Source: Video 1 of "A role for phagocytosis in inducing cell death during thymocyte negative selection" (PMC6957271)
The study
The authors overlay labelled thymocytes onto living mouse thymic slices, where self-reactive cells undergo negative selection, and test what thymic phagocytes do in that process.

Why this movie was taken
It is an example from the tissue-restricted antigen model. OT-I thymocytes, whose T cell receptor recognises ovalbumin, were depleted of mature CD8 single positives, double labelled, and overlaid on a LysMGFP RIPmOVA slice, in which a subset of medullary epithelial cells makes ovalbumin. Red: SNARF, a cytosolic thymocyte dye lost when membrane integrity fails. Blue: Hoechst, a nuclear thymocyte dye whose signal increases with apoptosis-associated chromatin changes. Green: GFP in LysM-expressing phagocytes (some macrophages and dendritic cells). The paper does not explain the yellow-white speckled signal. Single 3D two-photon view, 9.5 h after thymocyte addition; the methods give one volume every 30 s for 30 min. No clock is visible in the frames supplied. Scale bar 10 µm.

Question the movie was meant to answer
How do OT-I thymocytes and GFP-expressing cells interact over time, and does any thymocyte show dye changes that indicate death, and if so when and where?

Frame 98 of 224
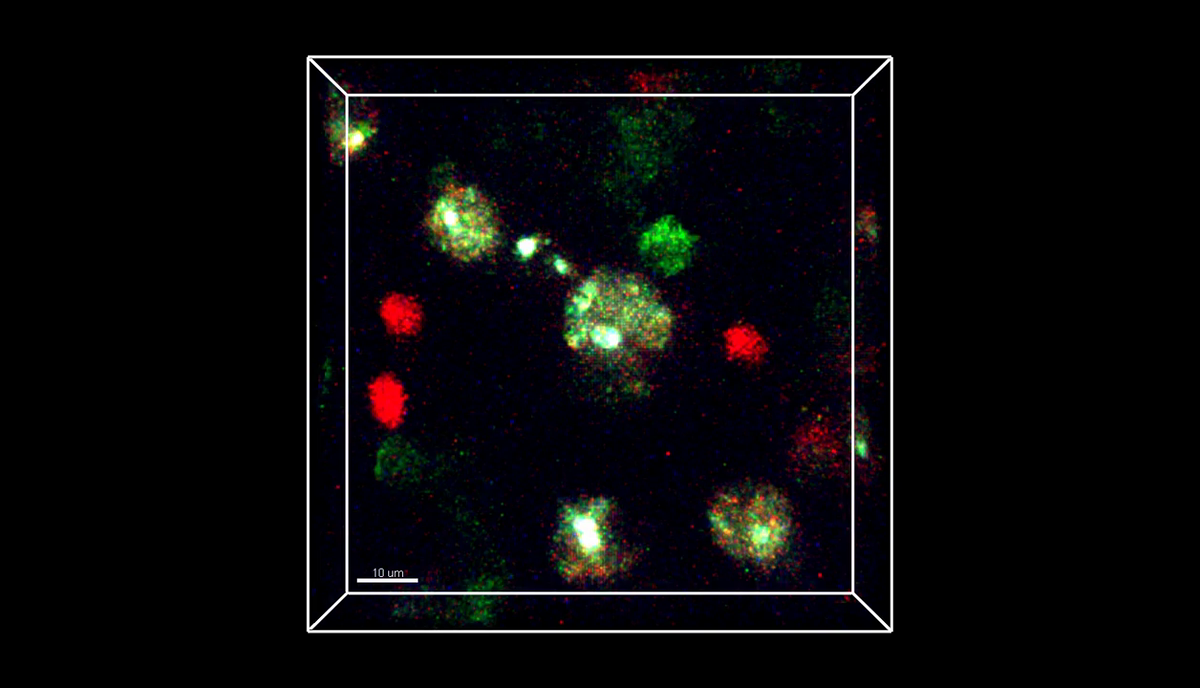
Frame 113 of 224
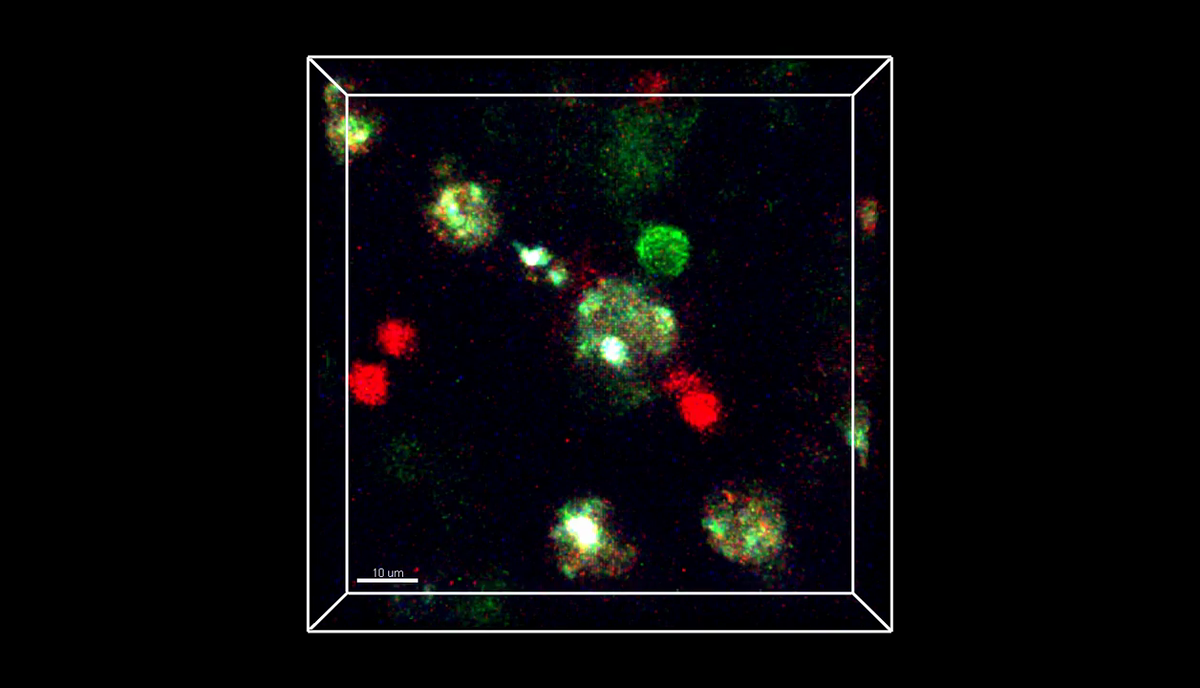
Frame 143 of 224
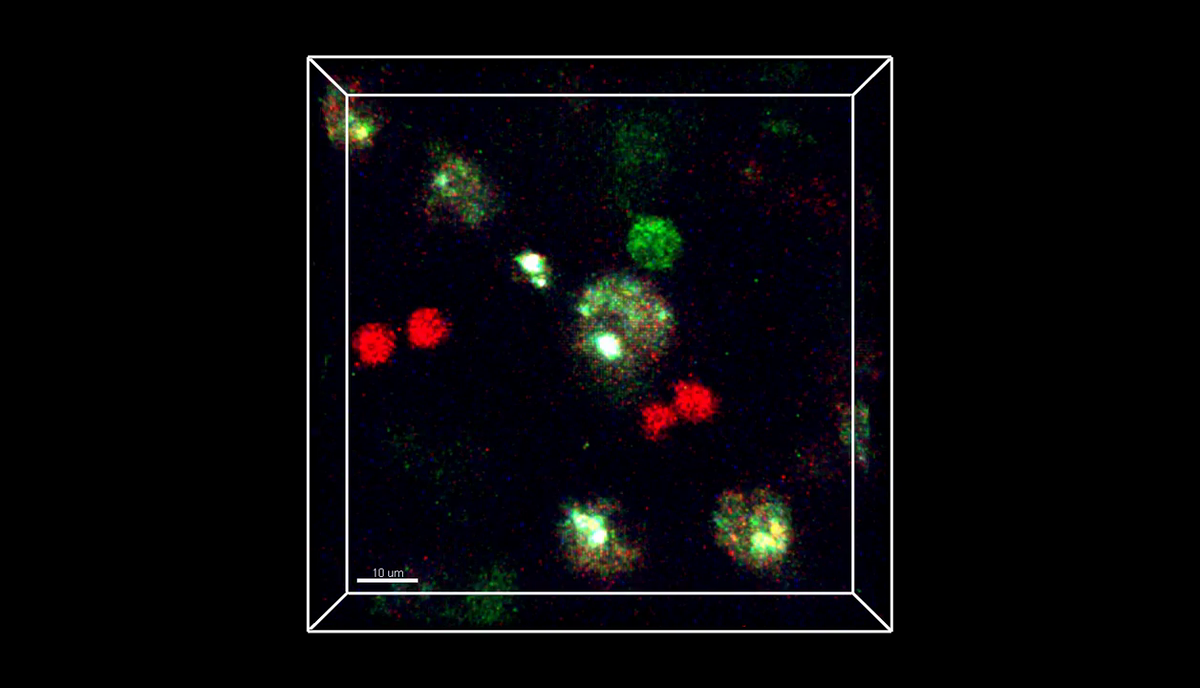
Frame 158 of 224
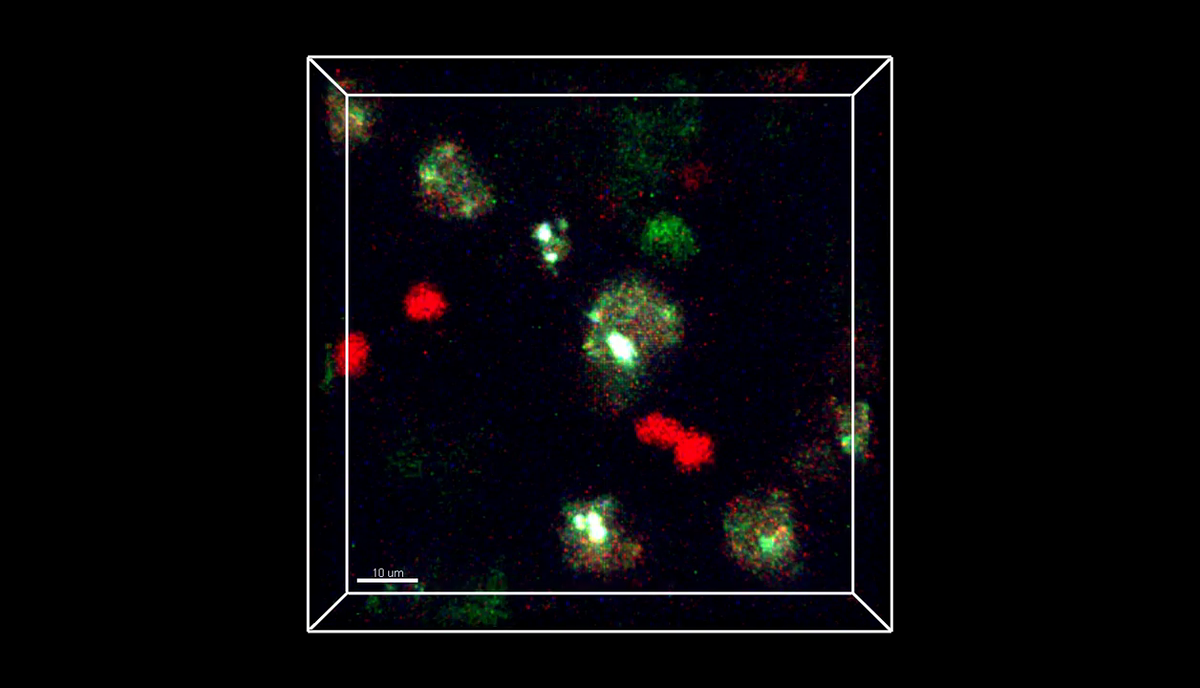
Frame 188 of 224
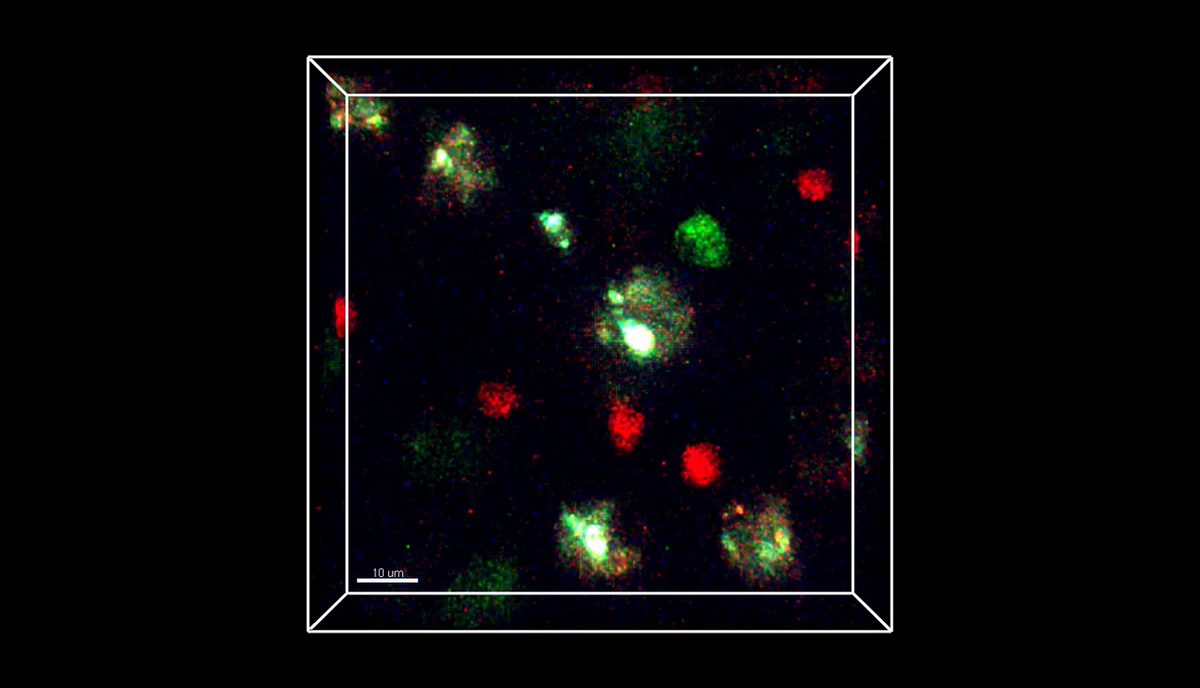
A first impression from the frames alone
The probable corpse becomes an all-channel granule and keeps brightening while its phagocyte fades. Seen: where the SNARF-positive thymocyte was lost, a faint body appears (frames 76-83), brightens by frames 89-95, and becomes the brightest object in the phagocyte by frames 165-218, while the host's other granules fade. Its GFP-channel signal rises too, although thymocytes carry no GFP. Known: phagolysosomes acidify, concentrate dyes and accumulate autofluorescent material. Inference: the movie may show the birth of one of the unexplained speckles from a single identified meal, so speckled phagocytes could be cells that have eaten many thymocytes. Movement toward the surface or a pre-existing granule rotating into view could look similar.

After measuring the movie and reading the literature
A swallowed thymocyte seems to become a bright speckle
In both films of this study (2 of 2 deaths, both picked by the authors), a thymocyte held by a thymic phagocyte loses its red dye, and minutes later a compact body bright in every colour channel sits in its place and lasts to the end, resembling the speckles such phagocytes already contain.

A phagocyte in the thymic medulla holds a red-labelled thymocyte. Is the bright granule later seen in that spot the remains of the meal? The deciding tests (depth, raw intensity, slices without labelled thymocytes or GFP) cannot be run on these display movies. What follows rests on two events, both chosen by the authors as deaths.

The body is real. The file holds 60 volumes about 30 s apart. The thymocyte keeps its red dye until about volume 18 and has largely lost it by volume 20. A faint body appears there in volumes 21-23 and saturates by volume 25 in green and blue, with red rising too. It persists to the end. 'Keeps brightening' must be softened: only its bright area can be followed, growing until volumes 45-54 and then levelling. The host dims, but mostly early and with its neighbours, so bleaching is the simpler reading.

From the first frame the still-red thymocyte contains a blue-rich spot, unlike most free thymocytes. That suggests, without proving, that its nucleus was altered before the red dye was lost. At matched blue, green relative to blue is 0.31-0.61 in that spot (5 volumes) and 0.98-1.59 in the body (12 volumes). Leakage of Hoechst at one fixed ratio would not do this. Cruder single-point ratios overlap, however, some having caught a neighbouring granule, and the display is clipped.

Video 2 repeats the order: 2 of 2. Its green-to-blue median rises from 0.86 to 1.63, though two early volumes come close to or reach the late range and a local-background version failed.

The best explanation is that the body is the engulfed thymocyte's remains (about 75%). The source of the green is untested: altered dye emission, host GFP or autofluorescence. Acid alone dims DNA-bound Hoechst. The chief rival is a host granule moving in. Depth is hidden, the blue spot is weak for several volumes before the body appears, and early host granules were nearly as bright. The repeat makes coincidence less likely.

The paper shows the end point: an arrow marks this white body in Figure 2b, under a general account of SNARF loss and Hoechst increase. I found no mention of the green, the persistence or the speckles. Dzhagalov 2013 reports the same death sequence in 31 of 31 cells, and retention of meal label by thymic macrophages is known. What may be new is small: the change of colour and the long-lived body, in two events. That older speckles are past meals remains a guess.

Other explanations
1. Hoechst rise on apoptotic chromatin plus bleed-through explains the colour without any new product (about 35%; compatible with the corpse being the body). For: blue rises; known death signature; channels are clipped display values, so a non-linear display could mimic a shift; single-point core ratios overlap. Against: matched-blue green/blue about doubles in both movies, and red rises again after its loss (122 in v23 to 241 in v25).
2. A pre-existing or mobile host granule comes into the place (about 15%). For: depth is hidden; blue signal is weak in v15-20, so tracking is broken; the spot follows the thymocyte only slightly better than the host (sd 4-5 against 5-8 px). Against: no equally bright host object just before; though in v1-16 host granules did reach 222-253 blue. Same order in Video 2.
3. Rise toward the surface or gain change as main cause (about 5%): neighbours do not brighten, but depth was not measurable.
4. A different meal at the same place (about 5%).
5. Noise or display artefact as the whole finding (under 2%): present in 36 consecutive volumes. Saturation still limits brightness claims.

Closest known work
Nearest, opened (passages): PMC3660248, Dzhagalov 2013. Same lab, dyes and LysM-GFP slices; blue/red ratio jumps at death in contact with or inside a GFP+ cell, 31 of 31. Its figures and movies were not viewed. Left as possibly new: green gain, a long-lived all-channel body, and its colour match to older speckles, in 2 events.
PMC9754631, opened (passages): thymic macrophages hold pHrodo-labelled meals in vitro and gain EdU from eaten thymocytes. Same: label kept by the eater. Differs: no tracking of one meal or colour change.
PMC7674423, opened (passages): Hoechst and pH.
PMC9373726 and PMC13645347, opened (passages): continuous eating by thymic phagocytes; no such imaging found. PMC7609743: opened, keyword search gave no match.
PMC10624656 and PMC7614509, abstracts only: lipofuscin-like lysosomal signal in microglia; tingible-body macrophages.

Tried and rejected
Upper-left cell as bleaching control: it leaves its window. First peer-speckle ratio included the white box lines; redone with a mask, where background-subtracted peer values were unstable (5th percentile -0.1 to 0.16, medians 0.62-1.15), so only raw peer ratios are used. Automatic spot picking sometimes caught a host granule, giving overlapping core ratios; the matched-blue test uses a few hand-checked positions (5 early volumes in Video 1), chosen by me. One script gave no output, rerun as a check. Video 2 was then measured in the same way: same direction, slight overlap, ring-background version failed. Motion test of spot with thymocyte versus host: inconclusive. Core brightness after v25: clipped, unusable.

